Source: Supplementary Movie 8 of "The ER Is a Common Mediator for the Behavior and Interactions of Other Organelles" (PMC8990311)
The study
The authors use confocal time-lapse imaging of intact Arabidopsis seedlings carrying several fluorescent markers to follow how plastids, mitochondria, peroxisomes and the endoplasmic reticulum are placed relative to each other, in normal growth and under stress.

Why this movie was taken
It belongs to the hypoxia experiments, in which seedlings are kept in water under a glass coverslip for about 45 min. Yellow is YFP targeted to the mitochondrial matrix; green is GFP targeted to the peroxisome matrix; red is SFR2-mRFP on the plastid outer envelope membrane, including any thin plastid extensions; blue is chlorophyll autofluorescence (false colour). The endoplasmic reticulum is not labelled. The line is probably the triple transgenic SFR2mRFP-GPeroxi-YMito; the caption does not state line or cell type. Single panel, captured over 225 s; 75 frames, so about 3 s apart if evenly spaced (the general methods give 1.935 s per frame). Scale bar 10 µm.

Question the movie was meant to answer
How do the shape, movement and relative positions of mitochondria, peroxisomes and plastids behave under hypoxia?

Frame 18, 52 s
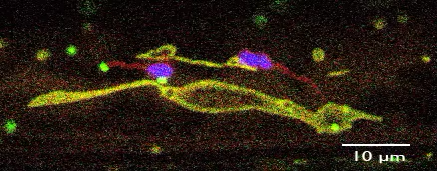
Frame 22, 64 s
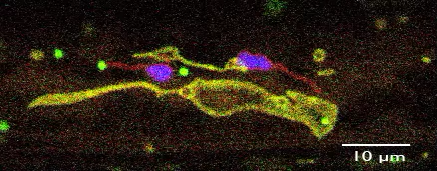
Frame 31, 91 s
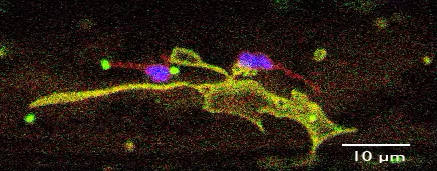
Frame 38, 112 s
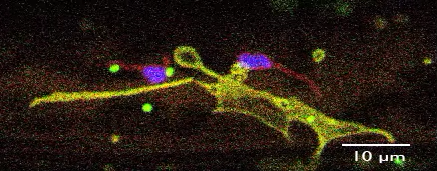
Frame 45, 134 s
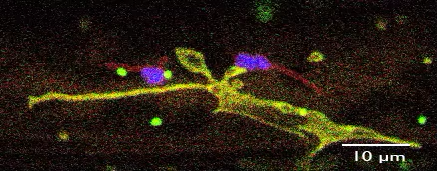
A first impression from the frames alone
The ring mitochondrion may wrap around a plastid envelope protrusion, and not merely touch it. Seen: the first plastid has a second, short SFR2-mRFP protrusion besides its stromule. SFR2 signal lies inside the ring's outline at about 36-64 s. The ring then retracts and the protrusion stands free beside it (about 70-134 s). After about 143 s the loop moves back over it. At 152 s an SFR2 patch sits where the loop's hole was, and SFR2 signal remains between the loop's strands at 179 s and 210-225 s. The hole's 'closure' may therefore partly be the hole filling with plastid envelope. Inference: the loop could repeatedly encircle or cup the protrusion, giving an extensive and reversible plastid-mitochondrion contact and perhaps a handle for pulling. Overlap in depth, or ER bounding both organelles, remains a strong alternative.

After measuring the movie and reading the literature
Mitochondrial loop twice overlies one plastid protrusion
In one oxygen-starved plant cell, a ring-ended mitochondrion twice moved over the same short finger of plastid envelope, which then showed inside the ring, but a single image plane cannot tell whether the ring wraps the finger or just lies over or under it.

A plastid in an oxygen-starved Arabidopsis cell carries a stromule and also a second, short finger of outer envelope. A ring-ended mitochondrion moves beside it. The first reader suggested that the ring wraps the finger, perhaps as a handle. All that follows is one ring, one finger, one cell, two episodes.

Wrapping is a claim about depth, and the movie has one plane, no z-stack and no ER label. That test cannot be run.

What can be tested is the overlap. YFP was collected in both red and green, so orange inside a loop could be YFP alone. After subtracting YFP the finger remained, continuous with the plastid. Envelope signal exceeded 10 grey levels in the ring's hole in 0 of 13 frames before contact, 9 of 9 at about 39-64 s, 0 of 19 with the loop away and 10 of 10 at 152-179 s. The ring is its own control. Overlap starts at frame 14, not 13, and the hole's closure is narrowing plus red filling.

The geometry is less clear. At the lower rim, YFP over the finger averages 0.82 of its flanks (0.64-1.01) and envelope signal persists beneath it, so both occupy one optical column. The ring leaves sideways, its left rim overlapping the near-tip in frames 23-25, without dragging it. Passing over or under explains this most simply, about 60%. Three measurements are against it or fail to help. The 18% dip could be partial exclusion. The finger looks about 0.4-0.5 µm longer inside the ring than afterwards, so a threaded ring could slip off a shortening tip. The loop is not consistently dimmer during overlap. Encirclement stays at about 25%.

As a handle the ring is not needed. With it away, the plastid backed off 0.9 µm while the near-tip shifted about 1 px; tip-on-plastid slopes are alike with the loop off (0.17 [-0.21, 0.63]) and on (0.13 [-0.73, 0.34]), though the intervals are wide. What holds the finger is untested. ER contacts are reported to pull out stromules, so ER is a reasonable inference.

I opened all five figures and the supplementary figure. Figure 5B prints this movie, with the loop over, clear of and again over the finger, but arrowheads and caption concern donuts and fusion. The nearest known result is the paper's own: mitochondria appearing to wind around a chloroplast, attributed to ER. Hypoxic rings are known. What is left is this one ring-and-finger pair.

Verdict: a real, reversible overlap; wrapping undecided and less likely; pulling unsupported.

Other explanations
1. True encirclement or cupping, about 25%. For: the protrusion is in the hole in both episodes (9/9 and 10/10 frames), the finger looks longer while inside, the hole narrows around it, and YFP dips 18% at the crossing. Against: sideways exit with rim and envelope signals overlapping; YFP not absent at the crossing. Untested: depth.
2. Bleed-through, noise or display artefact, under 3%. Against: 0/19 frames with the loop away, 19/19 in the two overlaps, signal continuous with the plastid. Local subtraction error exists at rims but is negative.
3. Mitochondrion tethered to or pulling the protrusion, about 10%. For: the finger is longer during overlap. Against: the near-tip holds with the loop absent. The two slopes cannot be told apart, which is weak evidence either way.
4. Shared ER sheet or strand that brings both to the same place. Compatible with any geometry above; not imaged in this line, so no separate probability.
5. Hole closure wholly due to red filling: rejected, since hole area in the YFP channel itself falls.

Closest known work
Nearest: PMC8990311 (opened, the source): elongated mitochondria appear to wind around a chloroplast and move with it, attributed to shared ER (Movie 7, Fig. 4F). Same: a mitochondrion seemingly around a plastid. Differs: elm1 mutant, plastid body, no ring. Left as new: a hypoxic ring whose hole repeatedly coincides with a short envelope protrusion, in 1 pair.
PMC4585081 (opened): torus, disc and giant mitochondria under hypoxia, with ER expansion. Differs: no plastid protrusion in a ring in the passages read.
PMC11094753 (opened): thin quasi-2D cytoplasm; mitochondria and peroxisomes pile up at stromules and rarely climb over plastids. Differs: no rings or hypoxia. It makes stacking uncommon in epidermal cells, which counts somewhat against simple superposition.
PMC10726010 (opened): ER contacts pull out stromules, which retract when contact breaks. Same: an anchor without mitochondria. Differs: mitochondria are not the subject.
PMC4719081 (opened): review citing chloroplast protrusions that form pocket-like structures with mitochondria and microbodies (reverse geometry).
PMC4740372 (not opened, abstract in search only): peroxule-mitochondria interactions in high light; different organelle.

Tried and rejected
Farthest-point tip tracking drifted in late frames, where the mask grew along the loop; fixed-row centroids were used. Frame-to-frame tip and loop steps correlate weakly (r = 0.19); plastid-relative tip and loop position correlate strongly (r = 0.80), which I attribute to slow plastid drift but did not separate. The frame 13-23 anchorage slope (-1.90) is uninformative because the plastid moved about 1 px. Rim dimming as a depth cue: dropped, since two measures disagree. Automated hole search in Movies 1 and 3 gave excess >20 in 35 of 178 and 3 of 156 detections, mostly very small holes not checked by eye; no rate is drawn. The left stromule as an anchorage control: its tracked tip jumps late, not usable.

